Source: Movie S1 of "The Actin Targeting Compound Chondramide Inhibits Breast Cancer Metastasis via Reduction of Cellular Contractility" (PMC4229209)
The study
The authors test what Chondramide, a natural compound that induces actin polymerization in vitro, does to migration, invasion, signalling and force generation of the highly invasive human breast cancer line MDA-MB-231, and to metastasis in mice.

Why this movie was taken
It belongs to a 3D assay of the forces cells exert on surrounding matrix. A labelled MDA-MB-231 cell (red) is embedded in matrigel containing 1 µm fluorescent beads (green); bead displacement reports matrix deformation. This is most likely the untreated cell; Movie S2 would be its counterpart pretreated for 24 h with 100 nM Chondramide. Both share one caption and the frames carry no label, so this rests on the caption's numbering. Single panel, cell near the centre, maximum projection of three optical slices 2 µm apart, 20× objective. Images were taken every 15 min over 4 h (16 frames in this file). No scale bar; from the methods, about 0.66 µm per pixel, so the field is roughly 200 µm wide.

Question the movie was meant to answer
Do the beads around the cell move during the recording, and if so, in which direction and how far?

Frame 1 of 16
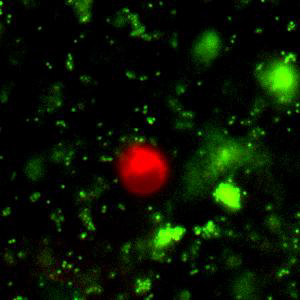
A breast cancer cell invading matrix has to pull on it. Actin polymerization pushes protrusions outward, integrins couple the actin network to the laminin-rich matrigel, and myosin II contracts actin so that the adhesions drag matrix toward the cell. Beads trapped in the gel should follow that deformation: inward movement would report pulling, outward movement pushing, and recoil a loss of tension. The experiment asks how much force an MDA-MB-231 cell, probably untreated here, transmits to its surroundings. Chondramide would be expected to disturb this because contraction depends on actin that can be continually remodelled.

At the start the cell is rounded, with a smooth outline, roughly 30 µm across by the estimated scale, and it shows no clear protrusion in these slices. It may not have spread after embedding, or may be moving in a rounded, amoeboid-like mode; one frame cannot decide. Its label is weaker in one half, possibly where the nucleus or a large vacuole excludes dye, though the marker's location is not given. Single beads lie close to its border and larger clumps farther away, so the nearby matrix can be read in several directions. Existing tension cannot be inferred, since this frame is only the reference for later displacement.

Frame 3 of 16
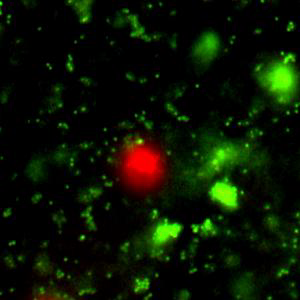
The cell is pulling on its matrix, and the pull comes from all around it. Over these 30 minutes beads above and below it, and on both flanks, converge on the cell body; the nearest move roughly 3–5 µm by the estimated scale, the two large clumps below and to the side about 2.5 µm, and most distant beads hardly at all. Stage drift would carry every bead the same way, so this converging, distance-dependent pattern points to a local force centred on the cell. Most of the displacement comes in the first 15 minutes. In the second interval the clumps shift less than 0.5 µm, while beads above and to the right still move in by about 1–2 µm. A fast load that is then held fits a contraction, probably by myosin II acting on actin coupled through integrins, that meets rising gel resistance.

The cell still shows no broad protrusion, so a rounded body does not mean it is mechanically passive. Thin protrusions, dim or outside these slices, may carry the traction. Cell shrinkage in an adherent gel could also contribute, but the border has blurred, perhaps from a shift in depth, so its size cannot be compared reliably.

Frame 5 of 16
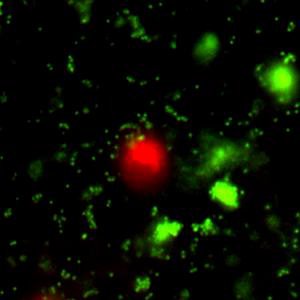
The cell keeps loading the matrix, but the pull looks less even and now centres near its upper pole. Beads against both flanks shift about 3–4 µm toward that pole, those just below it rise about 2 µm, and a row some 50 µm above descends 1–2 µm to meet them. The beads nearest above the cell stay almost still, as expected near a point of convergence. The two large clumps, which moved earlier, have nearly stopped, so pull and gel resistance may be approaching balance there.

The whole cell body moves about 4 µm toward the upper pole, mostly in the second 15 minutes, and the bead cluster on that pole rises with it. Both its upper and lower borders shift, so this is movement of the body and not only of its brighter part. Stronger actomyosin contraction or adhesion on this side could draw the body forward, an early sign of polarity, although no protrusion is visible. The cell outline is no smaller, which weakens shrinkage as the cause, with the caveat that a focus change may alter its apparent size.

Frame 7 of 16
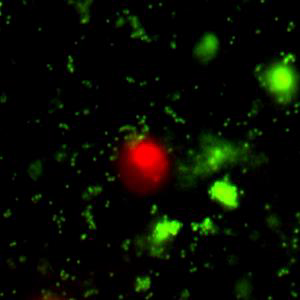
The cell still pulls on its matrix, but more weakly, and most of the new strain comes from one side. Beads to the right of the cell shift about 1–3 µm toward it, and those above its upper pole are drawn down by about 1–2 µm. On the left flank some beads creep in by up to about 1 µm and then slip out again by about the same, leaving little net change. Both large clumps are almost still, moving about 0.5 µm. Beads far from the cell stay put, so drift is not the cause. Apart from that small slip on the left, nothing recoils, so the cell has probably kept most of the tension it built up, with myosin contraction now adding strain through fewer or differently placed adhesions.

The body slips back about 2 µm from its upward position and slightly to the right, so the earlier hint of polarity has not become sustained movement. Inside it, the bright region becomes rounder and the dim half better defined, perhaps from internal rearrangement or rotation, though a change of depth could also do this.

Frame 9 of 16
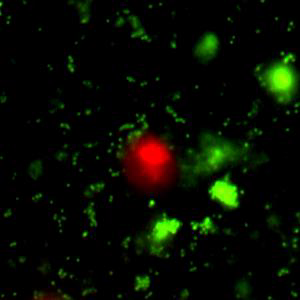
The cell body has now moved, shifting about 3.5 µm to the right and slightly upward in two nearly equal steps, and taking attached matrix with it. On the left flank the matrix lags: beads follow by less than about 1 µm in the first 15 minutes and by about 2 µm in the second, so that those nearest the cell end 3–5 µm farther in, those farther out move less, and distant beads stay put. The bead pair just below rises about 4 µm, mainly in the first interval. A body that moves first and matrix that follows would fit rear contacts being stretched and then dragging the gel. Traction also seems to shift between sides, perhaps as adhesions and contractile actin are remodelled.

Discrete beads and the large clump on the right barely move inward, so that matrix may resist, already be tensed, or anchor the cell through protrusions not visible here. The near edge of the diffuse clump there seems to retreat up to about 2 µm, hinting that the advancing body pushes on it, but it is too blurred to be sure. The cell remains rounded, with its lower border softer, so some tilt or depth change may accompany the shift.

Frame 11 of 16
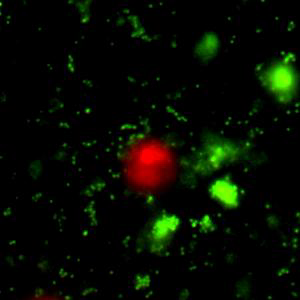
The cell now loses hold on one side while still pulling on the other. In the first 15 minutes the whole body slips down about 3 µm, undoing its last upward step, and matrix against its upper pole follows it by 1–2 µm. In the second, beads beyond its upper right shoulder move away by about 1–2.5 µm, the first clear recoil, while those on the upper left only drift back to where they were. The body regains about 1 µm upward at the same time. Below it, the bead pair rises about 2–3 µm and the lower clump and the beads beside it about 1.5 µm, while most distant beads stay put, so drift alone does not explain the pattern.

Weakened adhesions or reduced myosin tension on the upper right could release elastic matrix while lower contacts keep contracting. Outward pushing is less likely, as the right border of the body hardly advances. The cell looks rounder and more evenly labelled, possibly from loss of traction, although a depth change could also do this.

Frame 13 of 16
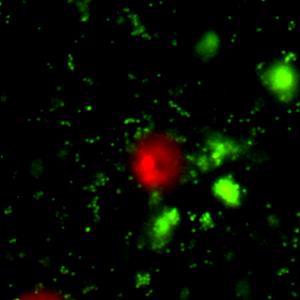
The cell and the matrix around it shift together, almost entirely in the second 15 minutes. The body moves about 4 µm to the right and 1–2 µm upward, and beads on every side of it go the same way: about 3–5 µm on the left flank and above, about as much on the upper right, 2–3 µm below, and about 1.5–2 µm for the compact right-hand clump. Even distant beads move about 1 µm upward, so a small part is drift of the whole field, but the rest fades with distance and is centred on the cell.

Because the adjacent beads keep pace with the body, the cell has hardly moved through its gel; cell and attached matrix are displaced as a unit. Pulling by a forward protrusion should draw the matrix ahead inward, and it moves away instead, losing nearly all the inward displacement the upper right had built up. Pushing ahead while rear contacts drag the gel is possible. So is a force from outside this cell or out of the plane, since focus changes too and a second labelled cell reaches farther into the lower edge.

Before the step the left flank slips out and the right is drawn back in by about 1 µm each. The bright intracellular region leaves the upper pole for the left and lower side, and a dark centre appears, which fits internal rearrangement or rotation.

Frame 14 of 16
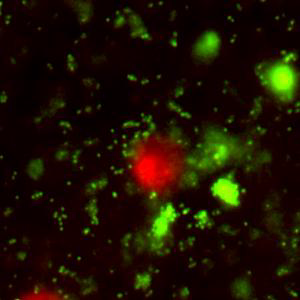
The cell keeps its new position while much of the matrix around it slips back, probably because contacts on that side let go after the last step. The body stays within about 1.5 µm, yet beads on the left and lower left flank, which had moved with it, recoil about 2–4 µm down and away, less with distance, giving up roughly half of that shift. Beads above the upper pole come back down about 2 µm.

On the lower right the cell gains a stronger hold: a bead pair moves about 6 µm up and left toward the body, and the small clump beside it about 3 µm. The compact right-hand clump returns by about 1 µm, so the body is no longer pushing it measurably. Release on one side with new traction on another would fit adhesion turnover, though leftward elastic return of the gel could explain part of both shifts.

Focus clearly changed, with beads entering the slices across the field, so near-cell displacements are less certain. The dark centre is lost in the same shift, but the bright region stays on the left and lower side, so its move away from the upper pole outlasts the change of focus.

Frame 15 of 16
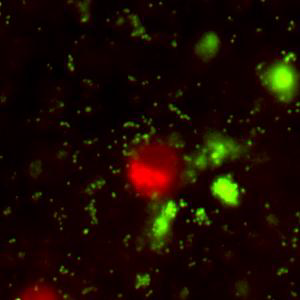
The cell now pulls hardest on the matrix below and to its right, and its body drops toward the lower side instead of keeping the forward position it held before. The body moves about 4 µm down and 2 µm back to the left, while the bead pair at the lower right rises about 5 µm, the small clump beside it about 2.5 µm and the top of the lower clump about 2 µm. Cell and gel closing on each other fit contraction through adhesions there. This mostly upward, distance-dependent shift makes leftward elastic return a weaker explanation for the hold at the lower right.

Matrix above the body follows it down by about 1–2.5 µm and beads close to its right flank come in by 2–3 µm, so upper and right contacts still transmit tension. Beads on the left flank slip outward by only about 1 µm at most, as the body moves toward them, and the compact right-hand clump and distant beads stay put.

The sharper view again shows a bright and a dim half, with the bright part now lowermost, continuing its move round from the upper pole. Rotation or rearrangement is possible, though focus contributes, and no protrusion is visible.

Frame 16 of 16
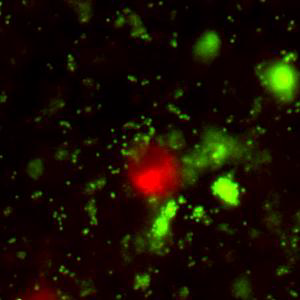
The cell ends the recording still pulling, mainly on the matrix at its lower right, while its body moves less than 2 µm. The bead pair there and the small clump beside it move another 2–3 µm and about 1.5–2 µm, up and left toward it. The lower clump, the compact right-hand clump and beads on the left flank barely move, so recoil on the left has paused. Such local strain with little body movement fits contraction through a few lower contacts, balanced by adhesions elsewhere.

The bright half narrows and the upper body seems to taper toward the attached beads. This could be reshaping, but clumps blur across the field, so a depth change is as likely. The second cell also fades, so its earlier extension may have been partly focus.

Over the series, beads near the cell move mainly inward, typically by 4–8 µm, by up to about 12 µm on the left flank and by about 20 µm at the lower right, with local recoil: the cell pulls in shifting episodes, probably as actomyosin and adhesions remodel. Only comparison with the treated cell can test Chondramide's effect.

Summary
An MDA-MB-231 cell, almost certainly the untreated one, strains matrigel by pulling, most likely through actomyosin coupled to integrin adhesions; neither was labelled. By 30 min beads on all sides converge on a rounded cell with no visible protrusion, most of it within the first 15 min. By 60 min the pull centres near the upper pole and the body moves about 4 µm that way; by 90 min the pull weakens and the body slips back. At 120 min the body shifts right and left-flank matrix follows. At 150 min matrix at the upper right recoils, the first clear loss of tension. At 180 min cell and adjacent matrix shift together up and to the right, and about half of the left-flank shift is lost by 195 min while the body stays. From then to 225 min traction concentrates at the lower right, where beads travel farthest.

The cell thus loads and releases the gel in episodes on different sides, as expected if adhesions and contractile actin turn over. In collagen, the strain energy around this cell line also fluctuates strongly, by about half its mean, and its direction changes before migration does [PMC3316584]. Here the body ends roughly 8 µm from where it began, so strong pulling produced little migration.

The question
Yes, beads near the cell move, mainly toward it. From frame 1 to 16, net inward movement is about 4–12 µm on the near left flank, about 8 µm below, and about 20 µm for the bead pair at the lower right. At the upper right it is only about 2 µm, because nearly all the earlier 5 µm was lost by 180 min. Movement falls with distance, to about 2–3 µm at 60–75 µm and under 1 µm for most beads beyond 90 µm, excluding simple drift, although the whole field shifts about 1 µm at 180 min.

The movie answers direction clearly and distance partly: scale is estimated, focus changes, and depth movement is unseen. Alone it cannot show Chondramide's effect. In the treated companion recording, beads within 45 µm move inward by a median of about 1 µm against 5–6 µm here, which agrees with its caption, but that is one cell each.

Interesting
1. The lower bead clump, first lying sideways, swings about 35° and lengthens toward the cell, mostly in frames 13–16; its near end rises about 15 µm and its far end only about 5 µm. The cell may pull along a narrow path, through a thin protrusion or aligned matrix. Fairly sure of the reorientation, less of the cause, since focus contributes. Test: deep z-stacks with membrane and actin labels.

2. Matrix below the cell keeps nearly all its displacement and matrix on the left about two thirds or more, whereas the upper right fell back almost to its start before regaining some. The cell may deform the gel permanently on the first sides, or simply hold tension. Unsure. Test: abolish contraction with latrunculin or blebbistatin and measure bead return.

3. The bright side of the cell moves round from the upper pole, by way of the left, to the lower side over frames 11–16, where it ends near the strongest pull. The steady order across different focus states favours rotation or internal repolarization. The treated cell's bright side also turns while its beads hardly move, so turning alone does not imply strong traction. Weak confidence in any link. Test: nuclear and centrosome markers with 3D tracking, asking whether reorientation precedes the change in traction.

